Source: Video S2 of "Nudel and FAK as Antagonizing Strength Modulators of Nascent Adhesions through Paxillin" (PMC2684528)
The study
The authors use RNA interference, overexpression of proteins and mutants, and live imaging in cultured human cells to ask what the protein Nudel (Ndel1), also known as a partner of the motor dynein, does in cell adhesion and migration.

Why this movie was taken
It films sparsely plated, freely moving human epithelial ECV304 cells about 60 h after transfection with pTER-Nudi-GFP, a plasmid that knocks down Nudel and also expresses GFP to mark transfected cells. The label "Nudi" in the first frame refers to this construct. A separate movie shows the control plasmid (pTER-Luci-GFP). One panel, greyscale. The first and last frames are GFP fluorescence images in which the bright cells are the transfectants; the frames between are time-lapse images of the same field, probably transmitted light (the mode is not stated). Frames are 2 min apart, for 576 min in total. Scale bar 30 µm.

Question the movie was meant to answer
How do the transfected cells behave over time, in their shape, their edges and their movement across the dish?

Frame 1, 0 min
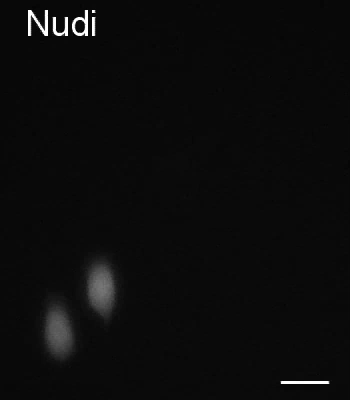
Two human epithelial ECV304 cells have taken up the Nudel knockdown plasmid and are making its GFP, so both are probably short of Nudel about 60 h after transfection. GFP reports plasmid uptake and expression, not the Nudel level itself.

A crawling cell of this kind normally pushes out a thin lamellipodium by actin polymerisation, anchors it to the dish through integrin adhesions that link to actin, pulls its body forward with myosin II, and releases its rear. Microtubules and dynein help by positioning the nucleus and centrosome and by carrying cargo. Nudel is known as a dynein partner; the experiment asks whether cells also need it to adhere and migrate, perhaps by stabilising new adhesions at the leading edge. If so, depleted cells might extend edges that fail to hold, and travel little.

At this moment the two cells lie close together but apart, each a compact, elongated body roughly 35 by 17 µm, one tapering at one end. Neither shows a broad fluorescent lamella, but cytosolic GFP is faint where a cell is thin, so flat edges could be present unseen. Untransfected neighbours would also be dark here, so the empty-looking area may hold cells. One still frame cannot show movement.

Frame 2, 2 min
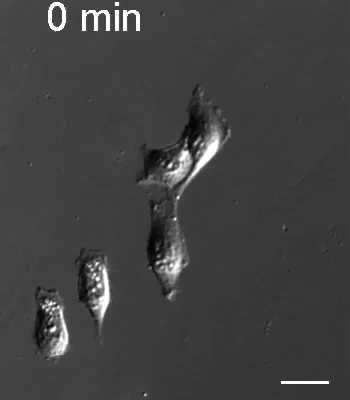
Both GFP-marked cells are attached and already polarised. Each has a blunt, slightly ruffled end facing the same way, and one narrows at the other end to a thin tail that its dim GFP missed, making it nearly 60 µm long. The blunt ends are probably fronts where actin pushes the membrane out, and the tail an adhesion still to be released, but only movement can confirm that. Transmitted-light relief now shows thin edges, and neither cell has a broad lamella, only a narrow fringe.

Three neighbours without detectable GFP now appear, a useful internal comparison if they retain Nudel. Two are pressed together, one spreading a wide, concave-sided edge; the third is joined to them by slender strands. That third cell is also spindle-shaped, and all the cells contain granules, so neither feature by itself marks knockdown. The movie's clock starts here at 0 min; the switch of imaging mode means no motion can yet be judged.

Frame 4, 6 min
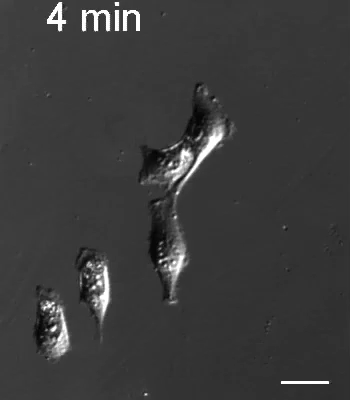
Both GFP-marked cells are actively remodelling their edges without travelling. In 4 min their blunt ends change outline, most clearly as the thin fringe on the tailed cell folds and reshapes at one corner, yet neither body shifts appreciably and the tail tip stays anchored. Actin is therefore probably still driving protrusion and ruffling at those ends, so this is not a simple arrest of the cell edge. Granules also rearrange inside the tailed cell.

The GFP-negative neighbours change more, but also mostly at their edges. The spindle-shaped one smooths its notched front, filling much of the gap beside the connecting strand with thin lamella, while its opposite end lengthens by about 3 µm and becomes narrow and squared off, probably held by an adhesion. The uppermost cell pushes a side ruffle out by a similar amount as its tip narrows.

Four minutes is too short to compare migration: a crawling cell might move only a few micrometres, and edge activity alone does not show whether protrusions hold.

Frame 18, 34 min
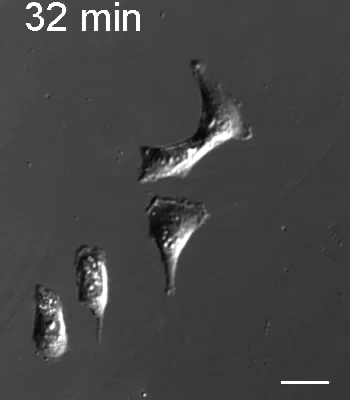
The GFP-negative neighbours are now converting edge activity into spreading and movement, while the two Nudel-knockdown candidates stay almost in place. The spindle-shaped neighbour's strand to the pair stretches thin and parts at about 18 min on the movie clock. A side protrusion has already appeared by 14 min, so detachment did not start the spreading but may have freed it. Lamella then fills in between this corner and the old front, making a ruffled fan nearly 40 µm wide. Its granule-rich body shifts forward roughly 10 µm and its narrowed rear about 5 µm, probably through adhesion at the front and myosin II contraction behind. The uppermost cell withdraws its trailing process and extends its tip and side ruffle by 10 µm or more.

Both GFP-marked cells keep ruffling, but neither widens its front and each gains at most about 2 µm; the tail tip remains anchored. That fits protrusions failing to hold, or a rear failing to release, though two cells over 28 min cannot decide between them.

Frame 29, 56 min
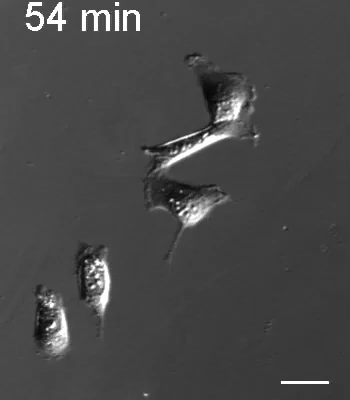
The spindle-shaped GFP-negative neighbour completes a clear crawling step. Its rear holds until about 36 min on the movie clock, then retracts roughly 20 µm by 42 min and re-anchors. Over the whole interval the granule-rich body moves about 20 µm forward and sideways; after 42 min the new tail tip stays fixed while the body draws it into a thin thread. Myosin II contraction against a held front probably pulled the old rear adhesion free. The front divides into two lamellae, and by 50–54 min one touches the lower cell of the pair again, so the earlier separation was not lasting. The touched cell narrows and its end forks, while its partner fills in a broad, ruffled side.

The GFP-marked cells still reshape only their narrow fringes. The tailed cell's tip recedes about 4 µm while its body gains only 1–2 µm, and the other cell has no long tail. This weakly favours poor front traction over a stuck rear alone, but does not show Nudel is the cause.

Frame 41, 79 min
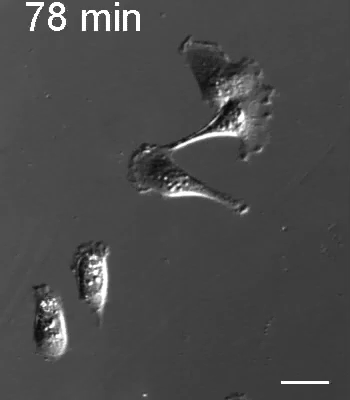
The spindle-shaped GFP-negative neighbour settles the competition between its two lamellae and turns. Its thread-like tail holds until 62 min on the movie clock, is mostly gone by 66, and is absorbed by 70. The lamella touching the pair rounds into a ruffled fan that advances about 10 µm, and the granule-rich body follows by roughly 17 µm. The opposing arm becomes a long, knob-ended trailing process, probably drawn out between a held tip and a contracting body.

The touched cell polarises away from that contact: its granule-rich body shifts to its far end, the contacted end thins, and a broad lamella fills in ahead. This resembles contact inhibition of locomotion, although the other cell's front persists at the contact. The uppermost cell widens its narrow tip into a leading edge.

The GFP-marked cells still ruffle, and the tailed one creeps. Its tip recedes about 6 µm more and its nucleus advances about 2.5 µm, several times less than the neighbour's body. The rear shortens faster than the body advances, further weakening a stuck rear as the sole explanation.

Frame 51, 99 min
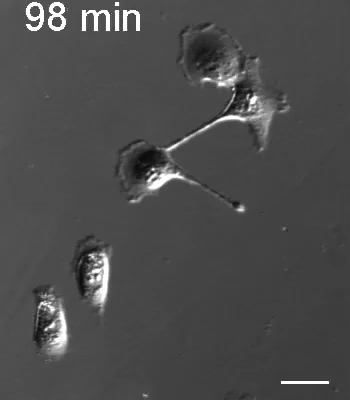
The GFP-negative neighbours are pulling apart while staying tethered. The spindle-shaped cell keeps its knob-ended tip anchored as its granule-rich body moves about 14 µm toward the front and the lamella gains about 8 µm, drawing the trailing process into a thread. The touched cell's body moves roughly 12 µm away from it, stretching its tail straight and thin, so the contact is probably under tension. Its broad lamella does not last: from about 84 min on the movie clock it resolves into three arms with concave edges between them, as if membrane withdraws between the surviving adhesions.

The uppermost cell retracts from this partner, leaving a narrow contact and a smooth rear edge from about 92 min, and spreads into a rounded lamella whose front advances about 9 µm.

The tailed GFP-marked cell creeps while its partner makes no net advance. The tailed cell's fringe extends about 4 µm, its nucleus follows by about 2 µm and its rear recedes about 3 µm; whether this protrusion holds is the next test of weak front traction.

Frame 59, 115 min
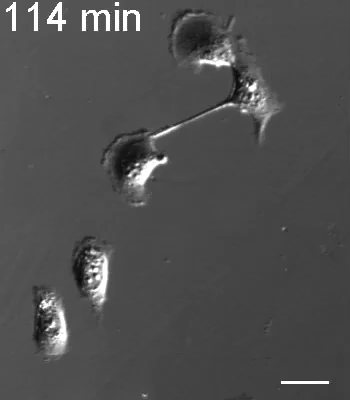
The spindle-shaped GFP-negative neighbour releases its long trailing process. The knobbed tip holds until 106 min on the movie clock, recoils about 25 µm by 108, covers a similar distance by 112, then slows to a stub. A failed adhesion releasing stored tension, followed by contraction, probably explains this. The granule-rich body moves about 13 µm and the front about 8 µm, without an obvious jump at release, so the tip was probably not a strong brake. The cell remains tethered to its touched partner, as their strand lengthens by about 10 µm.

That partner absorbs its knobbed arm and narrows the lower one. The uppermost cell withdraws its rear corners and advances, moving its rear about 12 µm and its front about 7 µm while keeping side contact.

The GFP-marked cells make no measurable advance over these 16 min. In the tailed cell the earlier fringe roughly persists and granules spread a few micrometres toward it, while the tail end recedes only slightly. Its protrusion therefore does not simply collapse, which tempers the weak-traction reading.

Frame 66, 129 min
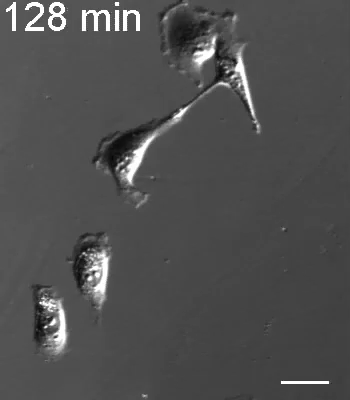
The touched GFP-negative cell loses its outer hold and reverses. Its side lamella is still spread at 118 min on the movie clock but gone by 122, and its granule-rich body shifts about 18 µm toward the uppermost cell. Failed outer adhesions plus myosin II contraction probably explain the sudden narrowing. Its lower arm stays fixed and straightens into a tail. Strand tension alone would pull it toward the spindle-shaped cell, so traction near the uppermost cell probably contributes. Its earlier polarisation away from contact was temporary.

The spindle-shaped cell absorbs its stub by 118 min, then extends a tapering process along the strand, with a swelling that moves outward. Its rounded fan narrows as it elongates. The uppermost cell advances about 7 µm and also protrudes from its formerly smooth rear.

The tailed GFP-marked cell's front gains about 3 µm more and persists, and its nucleus follows by about 2 µm; its partner stays nearly in place. Slow protrusion with the body creeping after it is the pattern, rather than front collapse.

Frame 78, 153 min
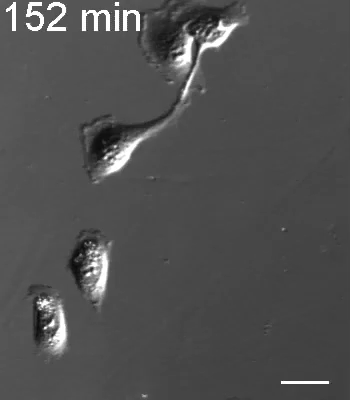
The GFP-negative trio keeps travelling through repeated rear release. The touched cell's tail holds until 132 min on the movie clock, then by 136 recoils nearly 30 µm to a short spike. The spike is absorbed between 148 and 152, leaving a smooth rear as the granule-rich body ends about 30 µm further on, beside the uppermost cell. Adhesion failure followed by myosin II contraction probably drives this. The uppermost cell advances about 14 µm.

The spindle-shaped cell again resolves competing protrusions: its lower process loses its terminal ruffle, thins and is absorbed by 148 min, while the side lamella spreads into a front roughly 35 µm wide and the body shifts about 10 µm toward it. The process linking it to the touched cell lengthens but curves; tension alone would straighten it, so it is probably anchored partway.

The tailed GFP-marked cell's tip recedes about 6 µm while its body shifts only a few. Its partner's fringe spreads about 3 µm sideways without translocation. Tail withdrawal still does not trigger a crawling step.

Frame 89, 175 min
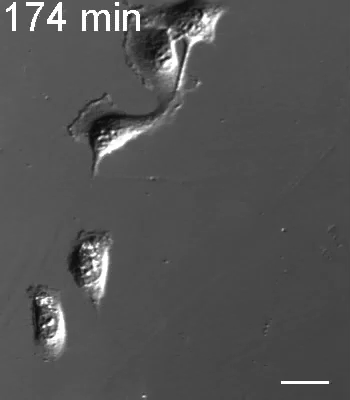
The spindle-shaped GFP-negative neighbour redirects its front and steers by dropping one side of it. By 160 min on the movie clock, the lower corner of its lamella is drawn out about 10 µm into a narrow point, then shortens by a similar distance between 166 and 174 min. The opposite corner meanwhile spreads into a ruffled fan that gains about 10 µm. Actin-driven protrusion probably continues at the fan while myosin II contraction reels in the losing corner. The granule-rich body follows only about 6 µm. Its linking process thickens up to the bend, where small ruffles come and go, supporting an adhesion partway along.

In the paired neighbours, the broad lamella advances about 9 µm, its lower edge reaches that process, and the partner's rear withdraws roughly 13 µm.

The GFP-marked cells keep ruffling and barely move in this interval: the tailed cell squares its front by filling one corner, with no net front gain, and its nucleus advances only about 1 µm. Since the movie began, though, its front has gained about 14 µm and its nucleus about 11 µm, so edge and body advance together, only slowly.

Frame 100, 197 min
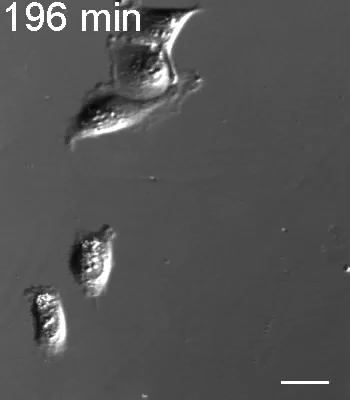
The tailed GFP-marked cell finally frees its rear, without a sudden jump forward. Its tail is mostly gone by 186 min on the movie clock, leaving a faint trace, probably a retraction fibre, and a rounded end about 6–8 µm further in. The nucleus advances about 2 µm, in line with its earlier creep of under 4 µm/h, while the squared front narrows to a ruffled knob at one corner. Speed that does not rise when the tail lets go argues more strongly against a stuck rear as the main brake, leaving slow protrusion or weak front traction. Its partner moves about 1 µm or less.

The spindle-shaped GFP-negative neighbour loses its lower spike between 182 and 186 min. Its body shifts roughly 12 µm toward the paired cells, and the lamella's outer corner becomes its new pointed end. Its inner lamella meets the advancing paired cell, closing the gap along a smooth boundary by 196 min. Ruffled membrane meanwhile spreads from the bend of its process, supporting adhesion there. The other paired cell draws in its rear by about 14 µm, so the trio is regrouping.

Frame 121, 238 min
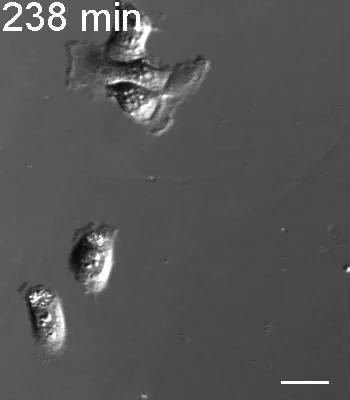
The spindle-shaped GFP-negative neighbour reverses polarity, turning its anchored linking process into a front. Ruffles appear along the outer side of this process by 202 min on the movie clock. The opposite pointed end shortens by 210 and is absorbed by 218 min, and the granule-rich body then follows the new lamella, ending about 20 µm away. Protrusion beginning before the tail is lost suggests that actin assembly on an established adhesion site starts the reversal, and myosin II contraction completes it.

The middle cell, squeezed between its two neighbours, drives a broad lamella about 25 µm out into free space while its body shifts little. The uppermost cell's spike holds until 230 min, then has recoiled roughly 20 µm by 238, probably after adhesion failure.

The formerly tailed GFP-marked cell replaces its knob with a wider ruffled fringe, and its partner draws one front corner out by about 4 µm; each nucleus advances only about 2 µm in about 40 min. Freed of its tail for about 50 min, the former still creeps no faster, which again points to slow protrusion or weak traction at the front.

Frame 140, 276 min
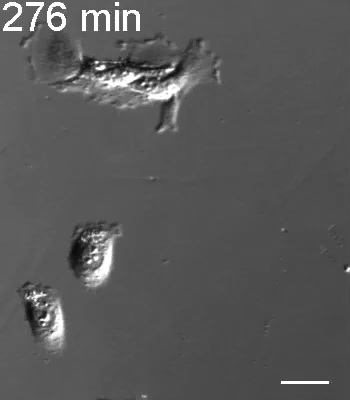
The GFP-negative trio compacts into a row of closely packed bodies while protruding outward. The uppermost cell pulls in its free end, with the main collapse between 244 and 250 min on the movie clock; its granule-rich body moves about 16 µm toward the middle cell, then elongates along it. Adhesion failure and myosin II contraction probably drive this rapid phase. Ruffled lamellae then fill in along both sides of the row, and the broad sheet at one end rounds into a fan, although overlapping boundaries make their ownership uncertain.

The spindle-shaped cell shifts its body more than 10 µm toward its newer lamella, which widens into a fan. Its lower corner narrows by 250 min to a stalk with a flared, anchored end, suggesting that membrane withdraws between surviving adhesions.

The formerly tailed GFP-marked cell rounds its rear by about 4 µm, its nucleus creeps forward about 3 µm, and one front corner gains about 2 µm; its partner ruffles almost in place. The former has also flattened, covering roughly a third more area than at the start, so it is slowly spreading as well as creeping.

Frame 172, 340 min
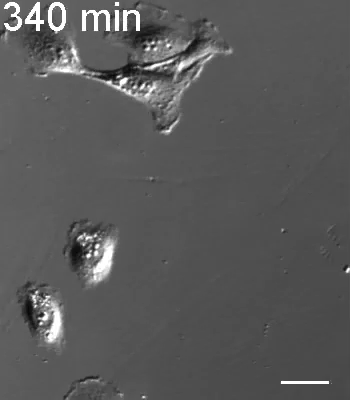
The GFP-negative trio breaks out of its packed row, each granule-rich body moving into lamella spread beforehand. One travels about 28 µm into the fan at the row's end, whose front advances at least 14 µm. Another shifts into the upper side lamella between about 298 and 318 min. The lowest stays near its place until 318, then moves roughly 18 µm toward the stalk as its opposite pointed end is withdrawn, and by 340 min granular lamella fills the stalk region. Whether this cell took over the stalk or its owner refilled it is unclear. Thin, taut bridges remain, so adhesions probably hold the contacts while traction and myosin II contraction pull the bodies apart.

A newcomer of unknown GFP status advances a broad, ruffled lamella about 14 µm into view.

The GFP-marked cells almost stay in place. The formerly tailed one absorbs its front corner, spreads ruffles along one flank by a few micrometres and moves its nucleus about 3 µm in an hour; its partner's nucleus shifts less than 1 µm. Protrusion changes site while the body keeps the same slow creep, consistent with weak front traction.

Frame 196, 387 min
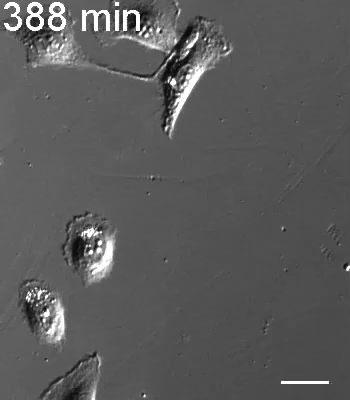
The lowest cell of the GFP-negative trio reels its body toward the stalk side, turning its broad triangular shape into a spindle. A bright granule cluster travels about 30 µm, while the stalk tip stays anchored, loses its blunt ruffled edge by about 364 min on the movie clock and becomes a point. Myosin II contraction against this adhesion and the ruffled opposite end probably compacts the cell. Fine projections along the withdrawing flank look like retraction fibres. The bridge to its neighbour lengthens and kinks at the cell, so pull there probably comes from both directions.

The middle cell draws its granules about 10 µm away and lifts its near edge off this neighbour, continuing the dispersal. The newcomer remodels its rounded front into a pointed lamella and advances about 15 µm.

The GFP-marked cell nearer the trio spreads a scalloped fringe around its front and flank, gaining about 4 µm, and the other barely changes. The former's nucleus follows by about 2 µm. The fringe persists and the body keeps creeping after it, so protrusions do hold; what is missing is a broad lamella and a fast step.

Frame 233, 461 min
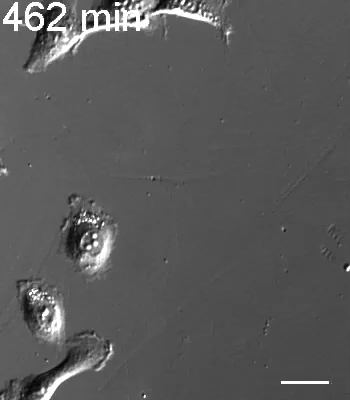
The lowest cell of the GFP-negative trio completes another crawling step, pulling its granule-rich body into the fan opposite the stalk. The stalk sharpens and shortens to about 412 min on the movie clock and has gone by 426, its end nearly 30 µm further in, probably as adhesions failed and myosin II contracted. The bridge loses its kink as this cell withdraws. Its left-hand neighbour then spreads membrane along it, closing the gap by 462 min, so the dispersal partly reverses. A short rod beside the bridge, of unclear ownership, is absorbed after 438.

The newcomer narrows to a neck, then spreads a ruffled fan about 14 µm further forward, close to a GFP-marked cell.

The GFP-marked cell nearer the trio makes its most persistent protrusion: its front gains roughly 11 µm and holds, granules shift about 9 µm toward it, and its nucleus follows only about 4 µm. For the first time the front clearly outruns the nucleus, the distance between them widening by about 8 µm. This weakens simple front collapse and raises slow nuclear following as an added limit. Its partner only squares one corner.

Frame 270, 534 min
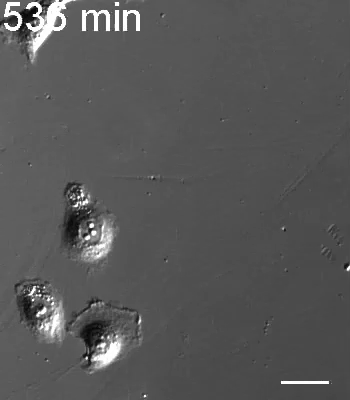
The newcomer completes a full crawling step: its fan broadens and advances about 19 µm while its bright, granule-rich body moves up the neck behind it, some 40 µm in all. Its tail still runs out of view at 512 min on the movie clock, has pulled in by at least 40 µm at 524, and by 536 is a blunt rear trailing a thin line, probably a retraction fibre. The front held while rear adhesions failed under myosin II contraction, probably throwing the body forward.

The GFP-marked cell nearer the trio makes its largest body shift so far. Its granules pack into the front protrusion, which narrows to a knob, and its nucleus moves about 6 µm, mostly between 486 and 524 min, as the rear draws in. Over the interval the nucleus keeps pace with the front, which also gains about 7 µm, so front and body stay coupled; at roughly 5 µm/h this is a faster creep, not a full step. Its partner's nucleus moves at most 2–3 µm.

The GFP-negative trio withdraws its arched edge from view between 474 and 486 min, leaving one anchored corner visible.

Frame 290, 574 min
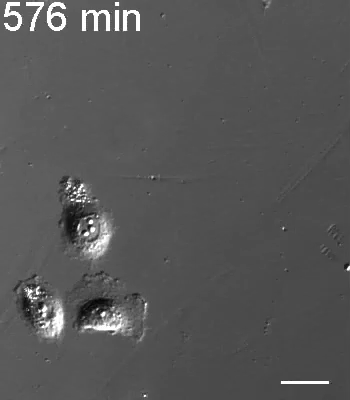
The newcomer keeps crawling and reorganises from a tailed into a broad, crescent-like form. Its rear spike holds to 550 min on the movie clock, is gone by 556, and by 562 the rear is a smooth, straight edge lying across the cell, probably drawn taut by myosin II between its side adhesions. The granule-rich body moves about 18 µm and the front gains a similar distance, but the lamella notches into two ruffled lobes, perhaps competing fronts. One heads into the gap below a GFP-marked cell.

Over the same period, the GFP-marked cell nearer the trio widens its knob and gains about 4 µm, while its nucleus follows only about 2 µm. Its earlier body shift therefore slows rather than becoming a crawling step. Its partner ruffles a front corner and draws in its rear by about 3 µm without moving its nucleus. Both therefore remain active but slow, although the newcomer's GFP status is still unknown.

The trio's last visible corner holds at 556, then leaves view by 570.

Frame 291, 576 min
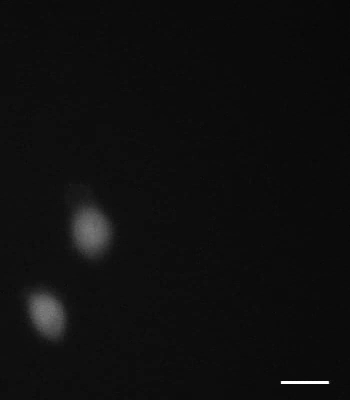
The closing fluorescence image settles the newcomer's identity: GFP is detectable only in the two slow cells, while the newcomer, in view 2 min earlier, shows none. It therefore joins the trio as a fourth GFP-negative cell able to take full crawling steps, and it did so beside the slow pair on the same dish, so a generally poor substrate or medium is an unlikely explanation.

Both marked cells kept GFP through the 9.6 h, so the plasmid probably stayed active, although Nudel itself is not measured. GFP fills their thick, nucleus-containing bodies, but the granule-packed knob of the cell nearer the trio is barely visible, probably because it is thin or crowded with organelles that exclude cytosolic GFP.

Overall, the marked cells never stop ruffling but creep slowly: between the two fluorescence images one moves about 36 µm and the other about 13 µm. This is consistent with Nudel supporting protrusion or adhesion at the front. In the separate control-plasmid movie, one GFP-positive cell moves about 250 µm in 8 h, so transfection and GFP alone need not slow a cell, though three transfected cells in all remain few.

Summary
Crawling ECV304 cells cycle through actin-driven protrusion, adhesion, body advance and rear release. Myosin II and integrin adhesions probably drive these steps, but neither was imaged. GFP-negative cells completed this cycle repeatedly. The spindle-shaped neighbour advanced its body about 55 µm between 79 and 175 min, then reversed polarity from 197 to 238 min by turning an anchored process into a front. Its group compacted by 276 min and broke apart by 340 min. A fourth GFP-negative cell took a full crawling step at 461–534 min.

Both GFP-marked cells ruffled narrow fringes and crept in one direction without rapid steps. The tailed cell's nucleus advanced about 12 µm in the first 197 min and about 24 µm in the remaining 6.3 h, the same average of just under 4 µm/h before and after its tail was lost by 186 min. Its front stayed a nearly constant distance ahead of its nucleus until about 387 min, then outran it by about 8 µm as a granule-packed protrusion formed. Meanwhile it flattened, its footprint growing from about 850 to 1,350 µm², while its partner spread only slightly. Net movement was roughly 36 µm for this cell and 13 µm for its partner.

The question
The transfected cells remain polarised, ruffle narrow or locally extended fringes, rarely spread broad lamellae and creep slowly. Over 9.6 h they average about 4 and 1.4 µm/h, against roughly 35 µm/h for the spindle-shaped GFP-negative neighbour from 79 to 175 min, a selected active period. In the control-plasmid movie, one GFP-positive cell spreads broad lamellae, draws out and releases long tails, turns repeatedly and moves about 250 µm net in 8 h, about 31 µm/h.

The movie answers the behavioural question clearly for these two cells: 79, 175 and 340 min show the contrast in shape, and 0 and 576 min show identity and net movement. With the control cell it makes an effect of transfection alone unlikely, but three transfected cells are few, the control was chosen as typical, and Nudel and adhesions are not visible. The steady creep and the unchanged speed after tail release point to a limit at the front, in protrusion or adhesion, more than to a stuck rear. General failure of front-to-body coupling is less likely, because the nucleus kept up for most of the movie. In SH-SY5Y cells, Ndel1 knockdown also impairs migration and shortens filopodia, and Ndel1 has been linked to WAVE-complex assembly and lamellipodial actin (PMC4992831).

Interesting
1. Both GFP-marked cells keep their fronts facing roughly the same way for hours, while the spindle-shaped GFP-negative cell turns and reverses and the control cell turns too. Reduced Nudel might impair protrusion or traction while sparing polarity, or slow cells may simply turn less. Confidence is moderate for the pattern, low for the cause. Test: track many cells, with centrosomes labelled and Nudel restored by an RNAi-resistant version.

2. In one GFP-marked cell, granules and front move ahead of the nucleus at 387–461 min, and the nucleus then keeps pace without closing the gap. Nuclear movement might be limited by dynein or by weak traction. Confidence is moderate for the lag, low for the mechanism. Test: label nuclei and organelles, measure traction, and attempt rescue with Nudel unable to bind dynein.

3. A GFP-negative cell's anchored process becomes its new front before the opposite end retracts (197–238 min). Existing adhesions may seed new polarity. Confidence is high for the order, low for the cause. Test: image paxillin and active Rac, then locally photoactivate Rac or disrupt the adhesion.

